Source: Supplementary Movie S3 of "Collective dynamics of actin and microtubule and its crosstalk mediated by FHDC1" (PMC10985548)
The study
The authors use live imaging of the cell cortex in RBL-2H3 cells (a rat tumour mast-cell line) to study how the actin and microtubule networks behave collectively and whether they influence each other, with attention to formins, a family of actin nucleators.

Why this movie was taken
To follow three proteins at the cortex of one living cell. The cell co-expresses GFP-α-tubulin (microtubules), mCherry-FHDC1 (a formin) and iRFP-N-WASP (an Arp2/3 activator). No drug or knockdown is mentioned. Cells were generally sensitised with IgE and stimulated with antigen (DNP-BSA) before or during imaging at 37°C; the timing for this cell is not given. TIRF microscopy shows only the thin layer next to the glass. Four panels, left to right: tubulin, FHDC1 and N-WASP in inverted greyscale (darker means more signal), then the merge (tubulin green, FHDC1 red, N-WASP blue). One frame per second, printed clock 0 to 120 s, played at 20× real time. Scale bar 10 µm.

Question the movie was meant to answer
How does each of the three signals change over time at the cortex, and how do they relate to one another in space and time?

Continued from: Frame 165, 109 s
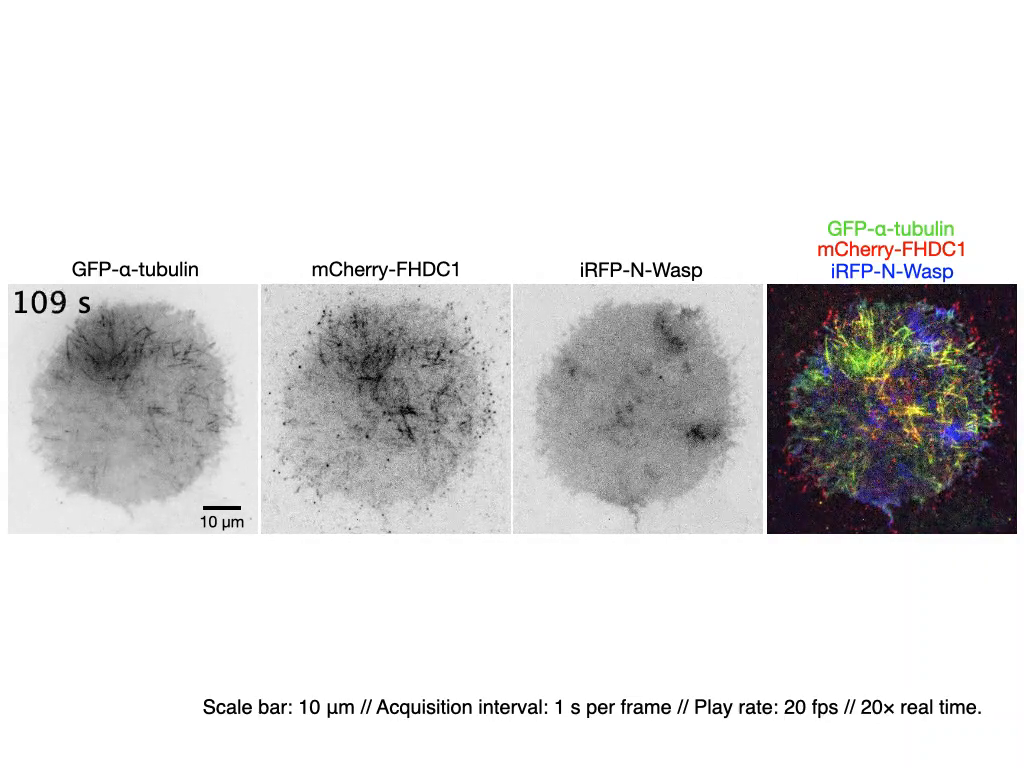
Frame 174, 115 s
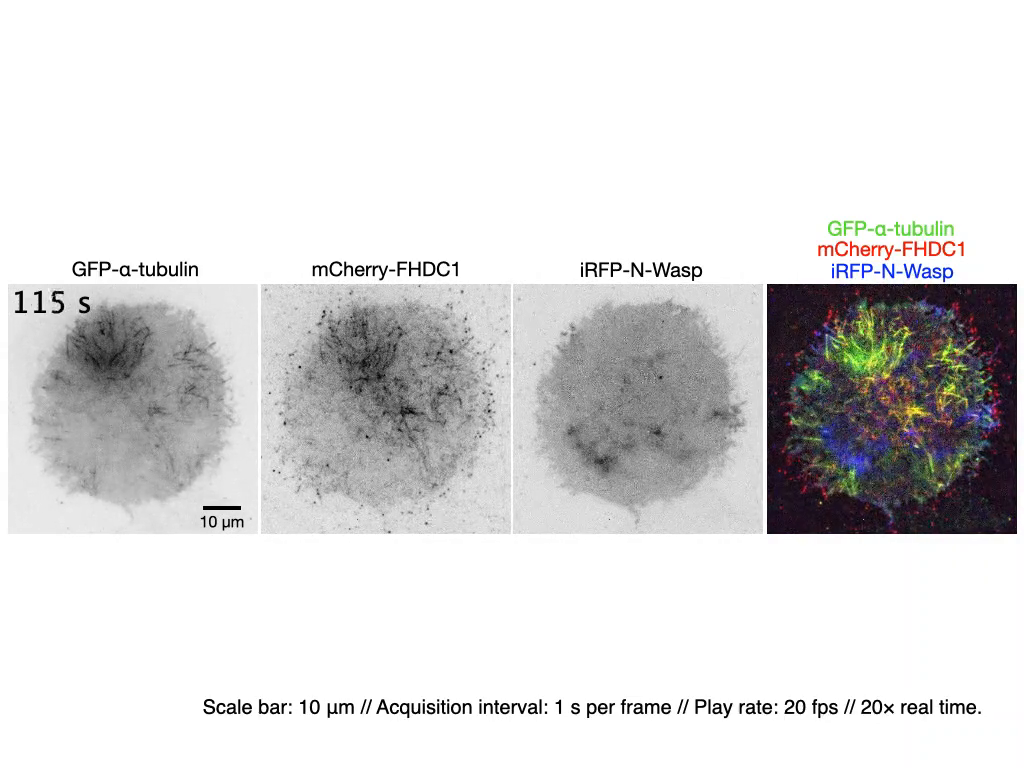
The cortex shuts N-WASP recruitment off on one flank and restarts it on the other, and the displacement anticipated at 109 s now shows. The elongated front condenses and moves inward at 110-111 s, dwindles to a focus by 113 s and is gone by 115 s. Microtubules and FHDC1 streaks become sparse along its inward path, beside the aster. The second front takes the opposite course, splitting at 111 s and ending as a thin rim at the cell edge. The fibres it overlapped thin by 115 s, again a few seconds after N-WASP strengthened.

Meanwhile the microtubule aster, which holds little N-WASP, fills out and sharpens with FHDC1 streaks, continuing the slow recovery. From about 111 s N-WASP builds beyond the fading central foci, in cortex with few fibres, and spreads toward the margin by 115 s, probably relayed from those foci through recovered membrane. A nearby marginal microtubule tuft is still visible, so any loss there has yet to follow.

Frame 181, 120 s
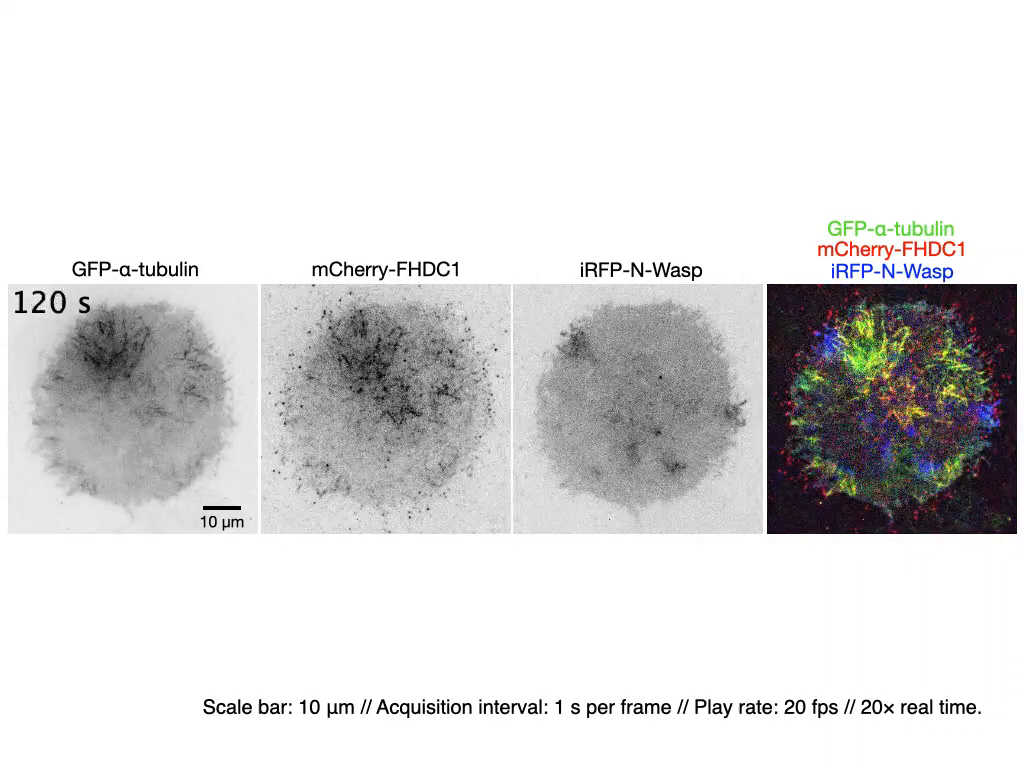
The cortex is still exchanging active sites as the movie ends. N-WASP on the flank beyond the centre condenses at 116 s and is largely gone by 119-120 s, while recruitment strengthens in a neighbouring focus roughly 20 µm away, probably by relay through the chain linking them at 117 s. That focus forms over an FHDC1 streak and sparse microtubules that were strengthening until about 114 s, and both are lost by 120 s, again lagging arrival by a few seconds. The nearby marginal tuft, by contrast, largely survives, so N-WASP that is brief or only adjacent need not clear microtubules. A new patch builds from 117 s beside the aster; fibres on that side start to fade, while the aster's main fibres and FHDC1 persist.

Over two minutes, N-WASP recurs in local, out-of-step waves about 30 s apart. FHDC1 and microtubules rise together through each quiet phase, are highest about 4-5 s before the local N-WASP peak, fall fastest at that peak, and are lowest about 5 s after it. They therefore lead N-WASP by roughly a quarter of a cycle rather than alternating in strict antiphase. FHDC1 recovers more slowly than tubulin. The order is clear, but the movie does not show which network causes the other's change.

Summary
This mast-cell cortex behaves as an excitable surface on which microtubules with FHDC1 build up, N-WASP then fires, and both microtubules and formin are lost as it peaks. N-WASP patches shift at typically 1-2.5 µm/s, so activation is probably relayed along the membrane, followed by inhibition. Fronts run inward by 16-21 s, outward by 27-29 s, and continue at out-of-step sites to 120 s. A modest cell-wide rhythm overlies them, with N-WASP highest near 12, 39, 70 and 111 s and lowest near 21, 58 and 94 s. FHDC1 streaks often overlap tubulin fibres. Averaged over all local N-WASP peaks, both signals are highest 4-5 s before the peak, fall fastest at it and are lowest about 5 s after it. Good examples are a margin at 88-104 s and the dense microtubule region at 68-77 s. Recovery is slower: tubulin in the dense region begins to return by about 78 s, fibres become distinct by 92-100 s, FHDC1 trails, and the aster is prominent at 120 s.

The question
N-WASP recurs in local travelling waves, with about 30 s (27-47 s for the middle half) between peaks at one place. FHDC1 and tubulin also cycle, almost together, and lead N-WASP by about 5-6 s, roughly a quarter of a cycle. This is not strict antiphase: at zero lag the signals are essentially uncorrelated. Tubulin correlates positively with N-WASP 6 s later and negatively with N-WASP 7 s earlier. The same order holds at the margin and centre, in both halves of the movie, and when the cell-wide rhythm is removed. Segregation is incomplete, since N-WASP overlaps fibres before they thin, and a marginal tuft survives nearby activity at 120 s. One cell, without perturbation, cannot show which network drives the other. TIRF cannot separate microtubule shortening from lifting off the cortex; signal between fibres falls too, so lifting or exclusion of cytoplasm may contribute.

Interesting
Microtubules and formin start to leave as N-WASP rises, before actin should peak: other work in these cells places N-WASP about 2.8 s ahead of Arp3 and Arp3 about 2.3 s ahead of actin (PMC11378572). Shrinking microtubules might therefore release FHDC1 and help start actin assembly, rather than only being pushed away by it. Confidence in the order is high, in the cause low to moderate. Test it by imaging actin with FHDC1 and EB1, by stabilising microtubules with taxol, by inhibiting Arp2/3, and with FHDC1 lacking its microtubule-binding domain.

Tubulin regains about 60% of its drop 16-20 s after an N-WASP peak, but FHDC1 only about 30%. Formin may reload only onto older or modified microtubules; expression of FHDC1 (INF1) is known to promote tubulin acetylation (PMC3480493). FHDC1 is also strong relative to tubulin on central streaks. Confidence is low to moderate, because diffuse tubulin and expression level affect the ratio. Test it with endogenous tagging and acetyl-tubulin staining.

Separate sites quieten together near 21, 58 and 94 s, although each also fires independently and most variation is local. A shared, limited pool of an activator or lipid could couple them. Confidence is low with three lulls in one cell. Test it with whole-cell correlation across many cells, and by local optogenetic Cdc42 activation while watching distant sites.

